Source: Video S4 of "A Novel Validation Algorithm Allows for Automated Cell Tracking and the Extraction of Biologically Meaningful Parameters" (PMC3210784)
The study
The authors film unstained cells in culture, detect and follow each cell through time with software, and check the output against reference tracks corrected by hand by scientists. They use the tracks to measure cell behaviour such as life time (the time between two mitoses) and how alike sibling cells are.

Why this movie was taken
It displays the genealogy of one cell, reconstructed from reference data set B: adult stem cells from rat exocrine pancreas, passage 39, seeded at low density in a plastic dish, with no drug or genetic treatment. Single panel, label-free grey image, 4x objective. Set B was filmed in both phase contrast and oblique illumination; which one is used here is not stated. The blue overlay is drawn by software and is not a stain; it appears to mark the chosen cell and members of its tree. Set B has 399 images, one every 10 min, about 66.5 h in all. No clock or scale bar; original pixels were 1.6 µm, but the movie is resized.

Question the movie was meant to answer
What becomes of one cell and any descendants over time: whether and when they divide, where they go, and how relatives compare?

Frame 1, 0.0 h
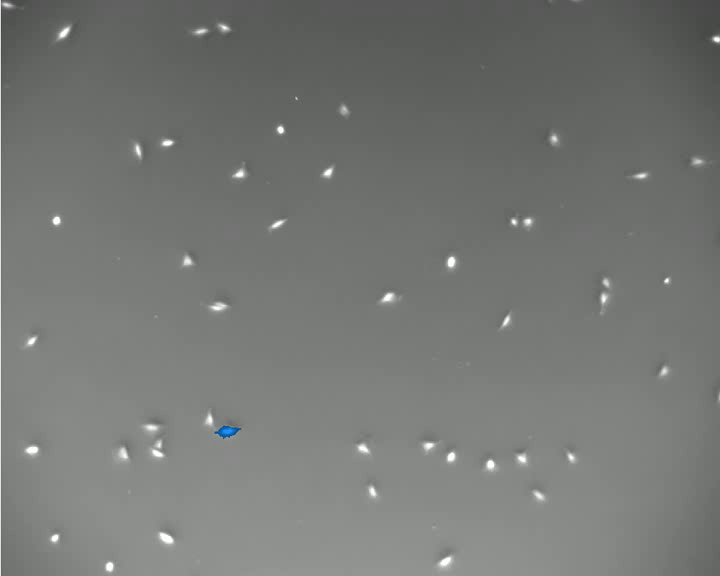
These are adult stem cells from rat exocrine pancreas, growing as separate adherent cells on plastic. Such cells typically grip the dish through integrin adhesions, extend actin-driven protrusions and crawl by pulling the rear forward with actomyosin. Before division they usually round up, loosening most adhesions so the spindle has room, then split and respread as two daughters. Nothing is stained, so contrast comes from cell thickness and edges: rounded cells look compact and bright, while thin lamellae nearly vanish. Nuclei and cell-cycle phase cannot be read directly. The experiment follows one founder, marked by the software, to ask when its line divides, how far members travel, and whether sisters keep similar timing.

At the start the culture is sparse, with a few dozen cells and wide free plastic, so crowding should barely limit movement or growth. The founder is elongated with tapered ends, which fits an attached, spread interphase cell; one unmarked neighbour lies close beside it, and their kinship is unknown. Most other cells are spindle-shaped or triangular, also attached and probably motile. A minority are round and bright: these could be entering mitosis, still spreading after seeding, or dying, and one frame cannot separate these. A few close pairs may be recent sisters or chance neighbours.

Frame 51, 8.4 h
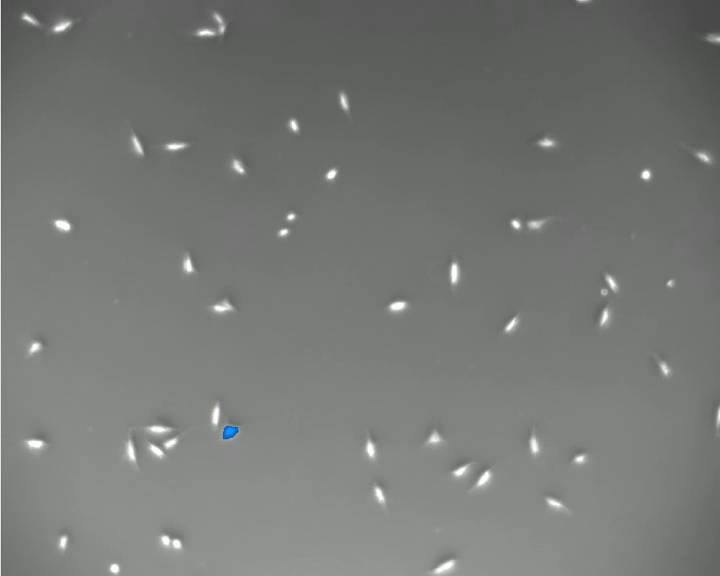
The culture is settling onto the plastic and beginning to divide, but the founder has not divided. It drew in its tapered ends within about the first 1.3 h and stayed compact with almost no net travel. Holding that shape for hours argues against ordinary mitotic rounding; weaker spreading or slow pre-division contraction is possible.

Several initially round cells lengthened into spindles without splitting, so many were probably still spreading after seeding, as actin protrusions and new adhesions flattened them, rather than entering mitosis. Elsewhere, one spindle-shaped cell contracted, was round at 5.5 h and had become two daughters by about 6.2 h. Another rounded at 6.5 h and was a touching pair by about 7.5 h, so mitosis can run from rounding to cleavage in about an hour. A third began to cleave at about 5.0 h, was two-lobed from 5.2 to 5.7 h, then drew back into one body by 6.0 h and stayed single. Failed cytokinesis, with the furrow relaxing and the halves rejoining as a probably binucleate cell, explains this best. One former spindle has stayed round since about 4.2 h, perhaps delayed in mitosis or detaching.

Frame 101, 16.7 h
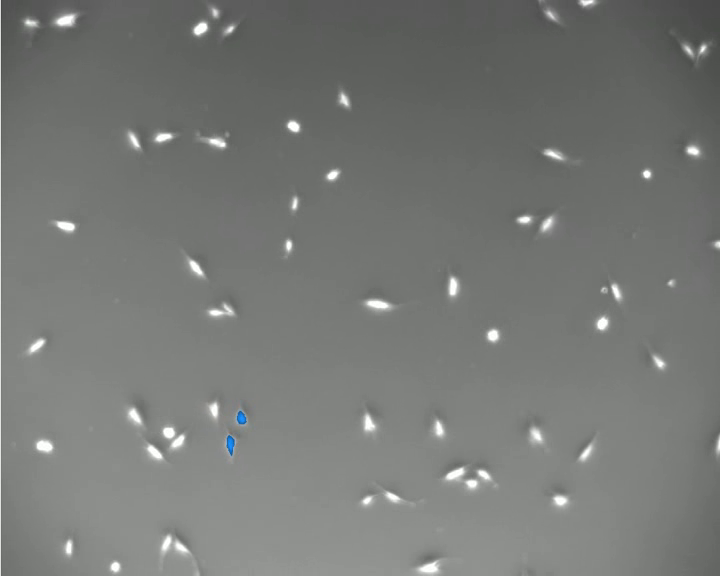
The founder has divided. It was compact and angular until 12.5 h, a smooth round cell at about 12.9 h, stretched at 13.2 h and two marked daughters by 13.5 h. Mitotic rounding thus took well under an hour, so its long compactness before that was probably weak spreading in interphase. By 16.7 h the sisters have moved apart and differ in shape: one is a tapered spindle, the other still compact, perhaps rebuilding adhesions more slowly.

Other families follow a similar course. The touching pair from 8.4 h has spread into two spindles with long, thin processes, and at least three more cells have divided, including one that was round at 15.4 h and a pair by 16.7 h. Two spindles rounded between 15.4 and 16.7 h, shedding their processes as expected for mitotic entry, though their splitting is not yet seen. The small cells already round at 8.4 h remain round and undivided, making delayed mitosis unlikely and poor attachment or death more probable.

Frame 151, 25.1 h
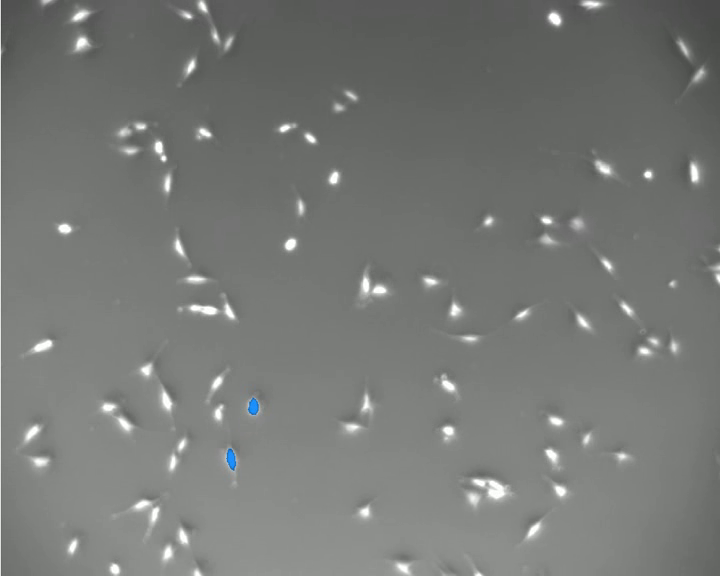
The culture has entered a burst of division, while the founder's two daughters remain undivided about 11.5 h after their birth, which fits interphase. The sisters have crawled apart, roughly doubling their spacing, mostly by small moves. Their shapes keep alternating: the tapered sister became compact by 19.5 h as the other lengthened, and by 25.1 h this had reversed. That weakens my earlier idea that one sister was slower to rebuild its adhesions; cycles of protrusion and retraction probably explain it better.

Around them, many cells divided. Round cells seen at 16.7 h were pairs by 18.0 h. The long cell whose earlier cleavage had failed re-entered mitosis as a single cell: it rounded by 20.6 h, stayed round or irregular, was elongated at 22.2 h and two by about 22.6 h. That took about 2 h, against an hour or less in the founder and most neighbours, perhaps because a doubled chromosome set is slower to align. The founder's unmarked neighbour rounded at 23.2 h and was two by 23.9 h. New daughters respread, some with small knobs that may be blebs, and others drew out long processes. Some sister pairs separated widely, while one cluster stayed packed. The persistent small round cells remain unchanged.

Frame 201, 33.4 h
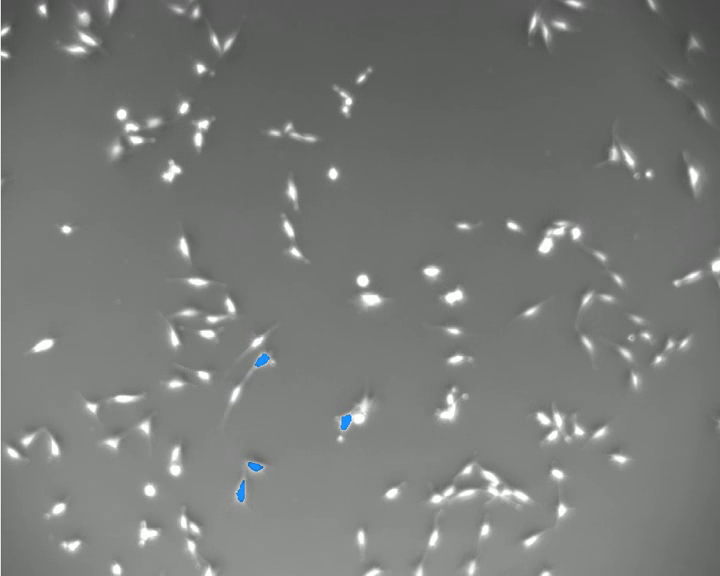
The founder's line has completed a second round of division, giving four granddaughters. Both sisters were compact at 26.4 h, probably rounding for mitosis. One stretched and had become two separated daughters by about 27.5 h, while the other blebbed, lengthened into a single bent body and was two cells by about 28.6 h. Their life times were therefore about 14 and 15 h. That similar timing fits sisters inheriting comparable size and regulator levels, though a shared culture could contribute.

Migration differs more than timing. One granddaughter pair dispersed: one cell moved next to unmarked spindles, and its sister crossed open plastic to touch another group by 33.4 h. Their cousins stayed close together, so a shared birth time does not fix how far cells travel.

Unrelated cells also divided: two rounded by 30.6 h and had become knobbed pairs by 32.1 h. The knobs are probably blebs, from cortical contractility during division and respreading. The packed cluster gained cells, then loosened into a chain of elongated cells.

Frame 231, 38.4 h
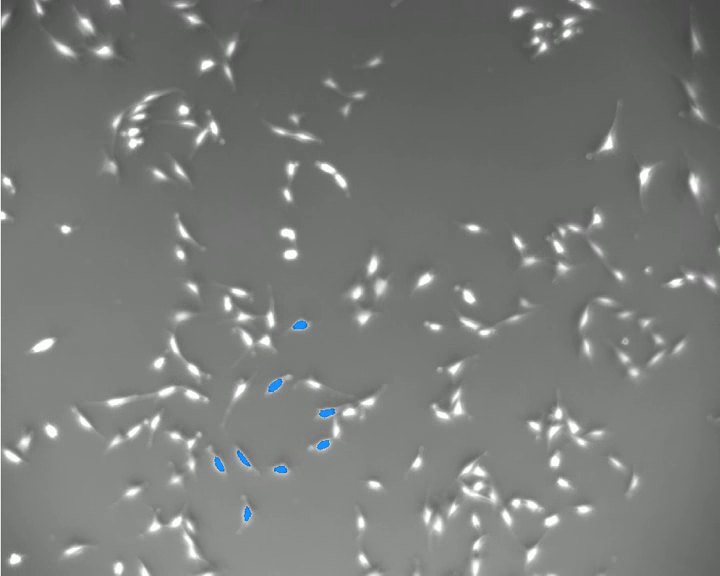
The founder's line has gone through a third division, giving eight great-granddaughters. The granddaughter touching unmarked cells split first, at about 35.9 h. Of the other three, two were then round and one was long and irregular, in cytokinesis; it was two by 36.1 h and all were pairs by about 36.5 h. Their life times were only about 7.6-9.0 h, clearly shorter than their mothers' 14-15 h. A shorter G1, perhaps as cells recovered from seeding, could explain this, but phases are not visible.

All four cousins divided within little more than half an hour although two had separated in space or setting, so inherited timing is plausible. Unmarked neighbours also rounded and divided around the same time, so a shared cue from the medium cannot be excluded.

The newborns respread into short spindles and crawled apart within about two hours. In the lower group, one cell now lies closer to its cousin than to its sister, so proximity is a poor guide to kinship.

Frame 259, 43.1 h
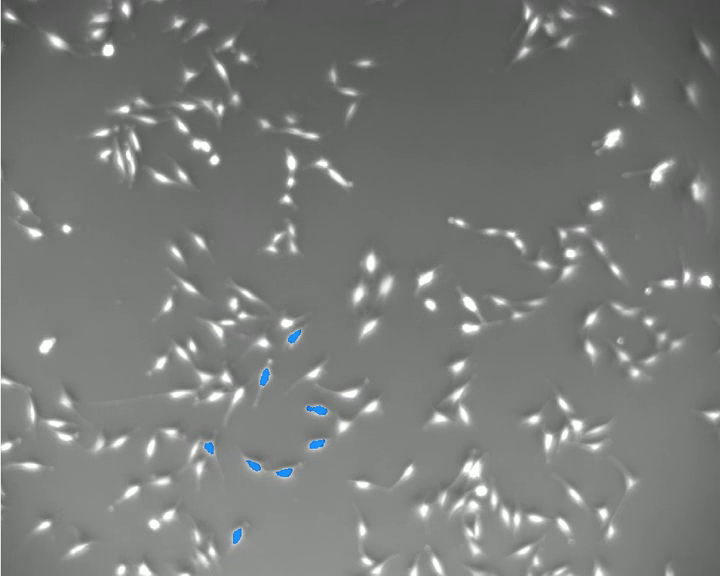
The founder's eight great-granddaughters are in a between-division phase: none has split by 43.1 h, about 6.5-7 h after birth. They have not yet reached the life times of their mothers (about 7.6-9 h), so it is too early to say whether their cycle has lengthened. They keep switching between short and tapered shapes but travel little. The outermost crawled further from its relatives, two others came nearly end to end, and one joined an unmarked group.

Unmarked cells, by contrast, are dividing in local bursts. Two adjacent rounded cells had become four by about 39 h, and the four drew together into a compact ring by 39.9 h and stayed there. Another two nearby cells were round at 41.6 h, were splitting by 42.3 h and respread as a chain of spindles. Such neighbours may be sisters with inherited timing, though their kinship is unmarked. Because the founder's line did not join in, a cue acting on the whole dish at once looks less likely. In the curved cluster, knobbed newborns respread into parallel spindles, probably aligned by mutual contact.

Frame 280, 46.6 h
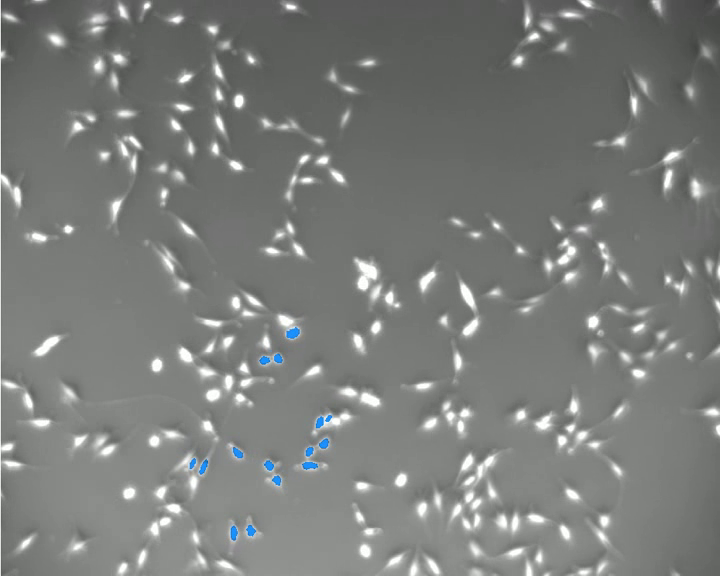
The founder's line is now in its fourth round of division, a tight wave: seven of the eight great-granddaughters split between about 45.4 and 46.6 h, giving 15 marked cells. Each drew in its tapered ends and became compact or round before splitting, as mitotic rounding predicts. The first was compact at 44.8 h and cleaving by 45.4 h. The topmost is still one broad, compact cell, probably in mitosis. Life times were about 9.4-10.5 h, all longer than any of their mothers' 7.6-9.0 h, so the cycle has lengthened by about an hour and a half.

Synchrony across scattered cells, including the distant outermost one, fits inherited timing. Yet unmarked neighbours also rounded and split then, including a group of four above the line, so kinship, shared starting conditions and local signals remain entangled.

Some newborns carry knobs, probably blebs. The first pair separated quickly; its sisters now appear to lie beside different cousins, again scrambling family order.

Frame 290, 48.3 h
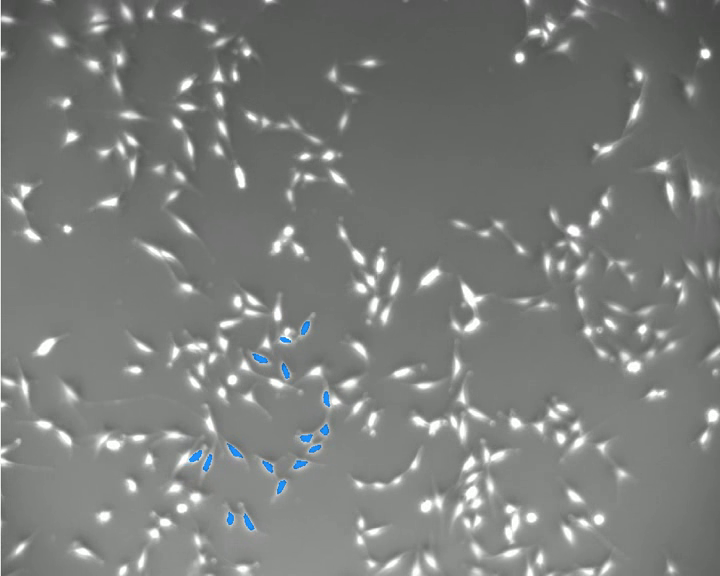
The founder's line has finished its fourth round of division, giving 16 marked cells. The last, topmost great-granddaughter was in mitosis, as suspected: it pinched into a bent, two-lobed body at 47.0 h and was two cells by 47.1 h, after a life of about 10.6 h. All eight cells thus divided within about 1.7 h, against about half an hour in the round before, so four generations have only modestly blurred the line's timing.

The newborns are now flattening and polarising, probably through renewed adhesion and actin protrusion: most short, knobbed cells became tapered spindles by 47.5-48.3 h. Several have settled into a loose arc mixing different families. In the topmost pair, one daughter crawled outward while its sister stayed against a round unmarked cell, which itself appears to split from about 47.8 h.

Nearby, a freshly split unmarked pair and a round cell beside it at 47.1 h became a row of four by 47.8 h and then an arc of spindles. Such matched timing again fits either kinship or a local cue. Other unmarked cells are only now rounding, so the dish as a whole is not synchronised.

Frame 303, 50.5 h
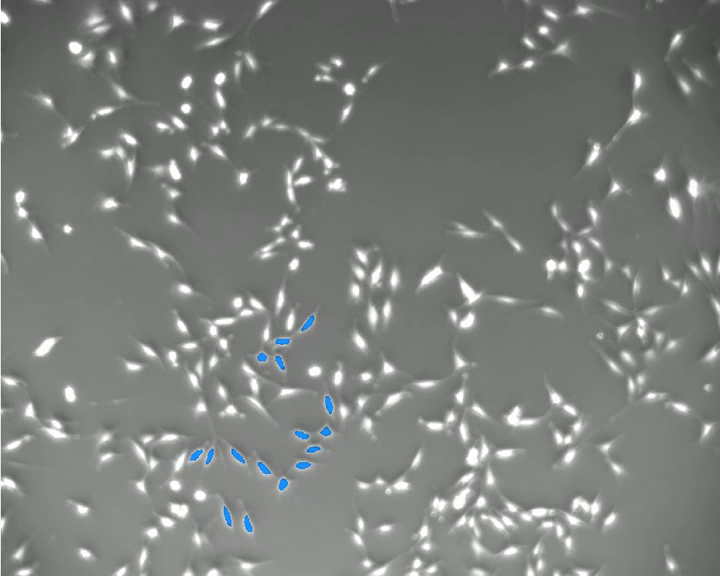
The founder's 16 descendants are back between divisions: none has rounded or split by 50.5 h, when they are roughly 3.5-5 h old, younger than any life time seen so far in this line. They are probably growing and replicating their DNA, though the phases cannot be read here. Most are tapered, attached spindles that shift by less than a body length, so the loose arc keeps its mixed family order.

Unmarked cells carry the divisions now. In the lower colony, a cell round at 48.3 h was two-lobed at 48.6 h and two cells by 49.0 h, so visible cleavage and separation take well under an hour. Neighbouring round cells split too, and their daughters respread into a chain. Farther up, two nearby cells were round at 49.5 h; one was cleaving by 49.8 h and the other by about 50.3 h. Several cells in the upper-left colony then rounded by 50.5 h, probably entering mitosis. Round cells now sit close to quiet marked ones, so proximity alone does not set division timing; inherited or starting cycle phase fits better.

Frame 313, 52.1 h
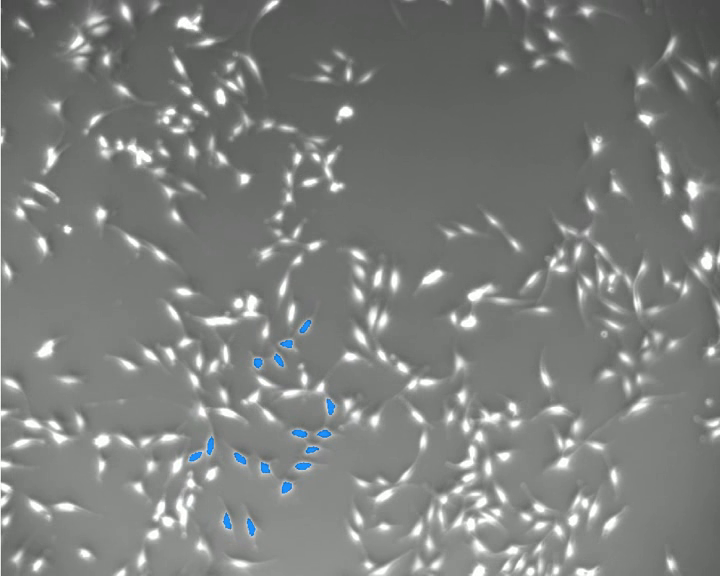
The founder's 16 descendants remain between divisions: none has rounded and split by 52.1 h, and each has moved less than about a body length. They are now about 5-7 h old, so none has yet reached the shortest life time seen earlier in this line (about 7.6 h); a delay cannot be claimed.

The unmarked upper-left colony has carried its mitotic entry through. One round cell had become two by 50.8 h. Below it, adjoining cells cleaved around 51.3 h and formed a tight ring of small daughters by 51.6 h. Further down, spindles rounded from about 50.8 h and had split by 51.6 h, so rounding to separation again took about an hour or less. Their daughters are loosening into a knobbed chain, probably blebbing as they rebuild adhesions.

Round cells beside the lowest marked pair also divided and fanned out into spindles by 51.6 h, while that pair stayed undivided, further evidence that contact alone does not trigger division.

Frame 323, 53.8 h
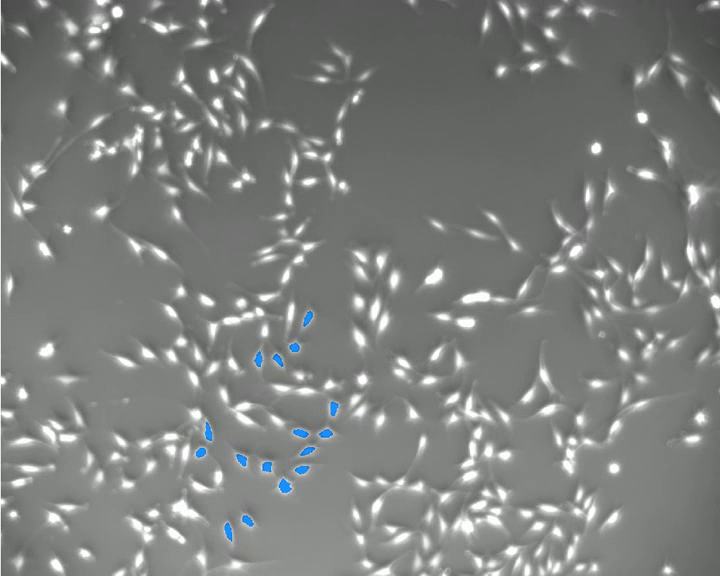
The founder's 16 descendants are still between divisions at 53.8 h. They are now about 6.5-8.5 h old; the eldest have passed the shortest life time seen in this line (about 7.6 h), but none has reached their mothers' 9.4-10.6 h, so there is no sign of a delay. A few, including one in the upper group and one of the far-left pair, have become more compact. That could be early mitotic rounding, but these cells have often shortened without dividing.

Unmarked families keep cycling. An isolated round cell beside the open plastic had split by 52.5 h, and its daughters stretched into a chain of spindles. In the right-hand colony another, round at 52.6 h, was two-lobed at 53.0 h and separated into knobbed daughters by 53.5 h. By contrast, a cell further down has stayed round since 52.5 h without cleaving, so it may be delayed in mitosis or poorly attached. Two more cells on the upper right rounded by 53.5 h, probably entering mitosis. The upper-left ring and knobbed chain have opened into spindles as their newborns respread.

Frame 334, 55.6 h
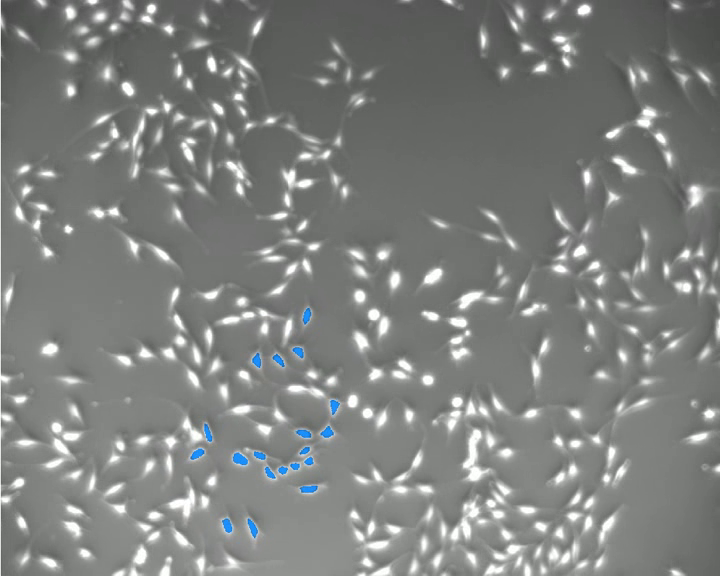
The founder's line has begun a fifth round of division. Three of its 16 descendants split, giving 19 marked cells, and all three sit close together in the lower arc. The lowest pinched into a two-lobed body at 54.5 h and was two cells by 54.8 h. A neighbour rounded at 54.8 h and had split by 55.3 h, and the third, round at 55.0 h, was two by 55.6 h. They lived about 9.1-10.1 h, close to their mothers' values. Followed back through the movie, the lowest and the third are sisters and the neighbour is their first cousin, all from one granddaughter of the founder. Early division therefore runs in one branch, which fits inherited timing, although these cells also share a location.

Unmarked cells are also dividing. The cell round since 52.5 h cleaved at about 55.0 h and its daughters lengthened by 55.6 h, so it was probably in slow mitosis; this argues against poor attachment. Several neighbours on the line's right flank have newly rounded, probably entering mitosis, while the adjacent marked cells remain spread.

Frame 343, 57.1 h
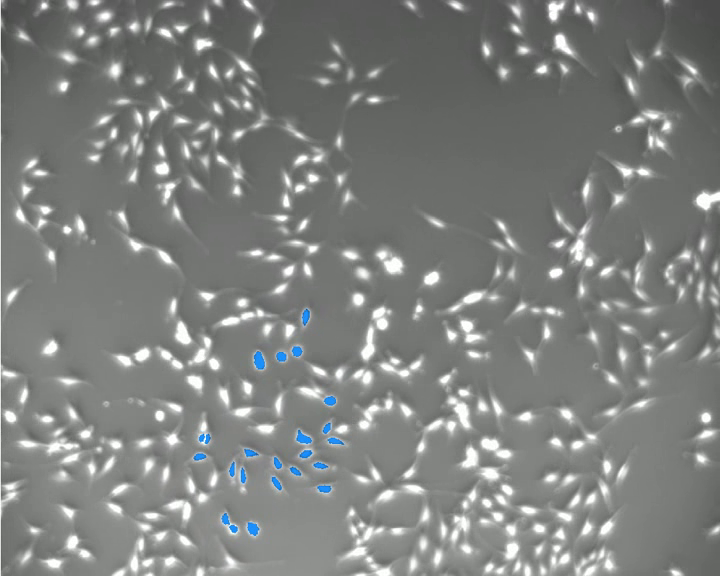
The fifth round of division is spreading through the founder's line. Four more marked cells have split, bringing the count to about 23, although the newest far-left and lowest pairs still touch. One arc cell was two by 55.8 h; it is the last of the four cousins whose branch opened this round. Another at the right of the group was round at 56.5-56.6 h and two by 56.8 h. Life times are about 10-11 h, at or slightly above their mothers' 9.4-10.6 h.

Others are probably in mitosis. Two of the upper group are round, the right-flank cell drew in its taper by 56.6 h, and a neighbour that had rounded is now irregular, perhaps cleaving. The topmost cell remains a spindle, so relatives are not perfectly synchronous.

The unmarked round cells on the right flank have split, mostly by 56.5 h, and their knobbed daughters are opening into an arc. The marked cell beside them rounded only afterward, which fits either slightly offset inherited timing or a local cue. One cell farther up stayed disc-shaped throughout; a phase-contrast recording of this field shows it dark with a broad flat skirt, unlike bright mitotic cells, so it is probably a well-spread interphase cell.

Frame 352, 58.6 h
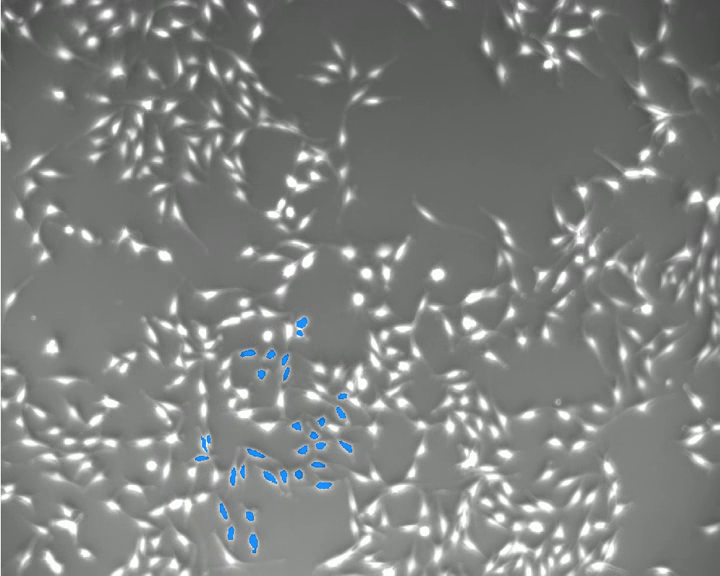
The fifth round of division has nearly finished in the founder's line: seven more marked cells split, giving 30. The three compact upper cells divided first, by 57.6 h, and the right-flank cell also cleaved then, confirming mitotic rounding. An irregular cell in the centre separated by 57.5 h, the outermost by 58.1 h and another central cell by 58.5 h. These cells lived about 10.6-12 h, longer than the wave's first dividers (9.1-10.1 h) and mostly longer than their own mothers. The wave has spanned about 4 h, against 1.7 h last round, so small differences in cycle length are probably accumulating and loosening inherited synchrony.

Two cells appear undivided. The far-left one remains a spindle, although its sister split at about 57 h, while the topmost drew in its taper by 58.5 h, probably entering mitosis. The small cell touching it is a newborn from the upper group that crawled there, not its daughter.

Most newborns are already elongating and moving apart. The unmarked disc-shaped cell farther up is unchanged and still looks flat and spread rather than mitotic.

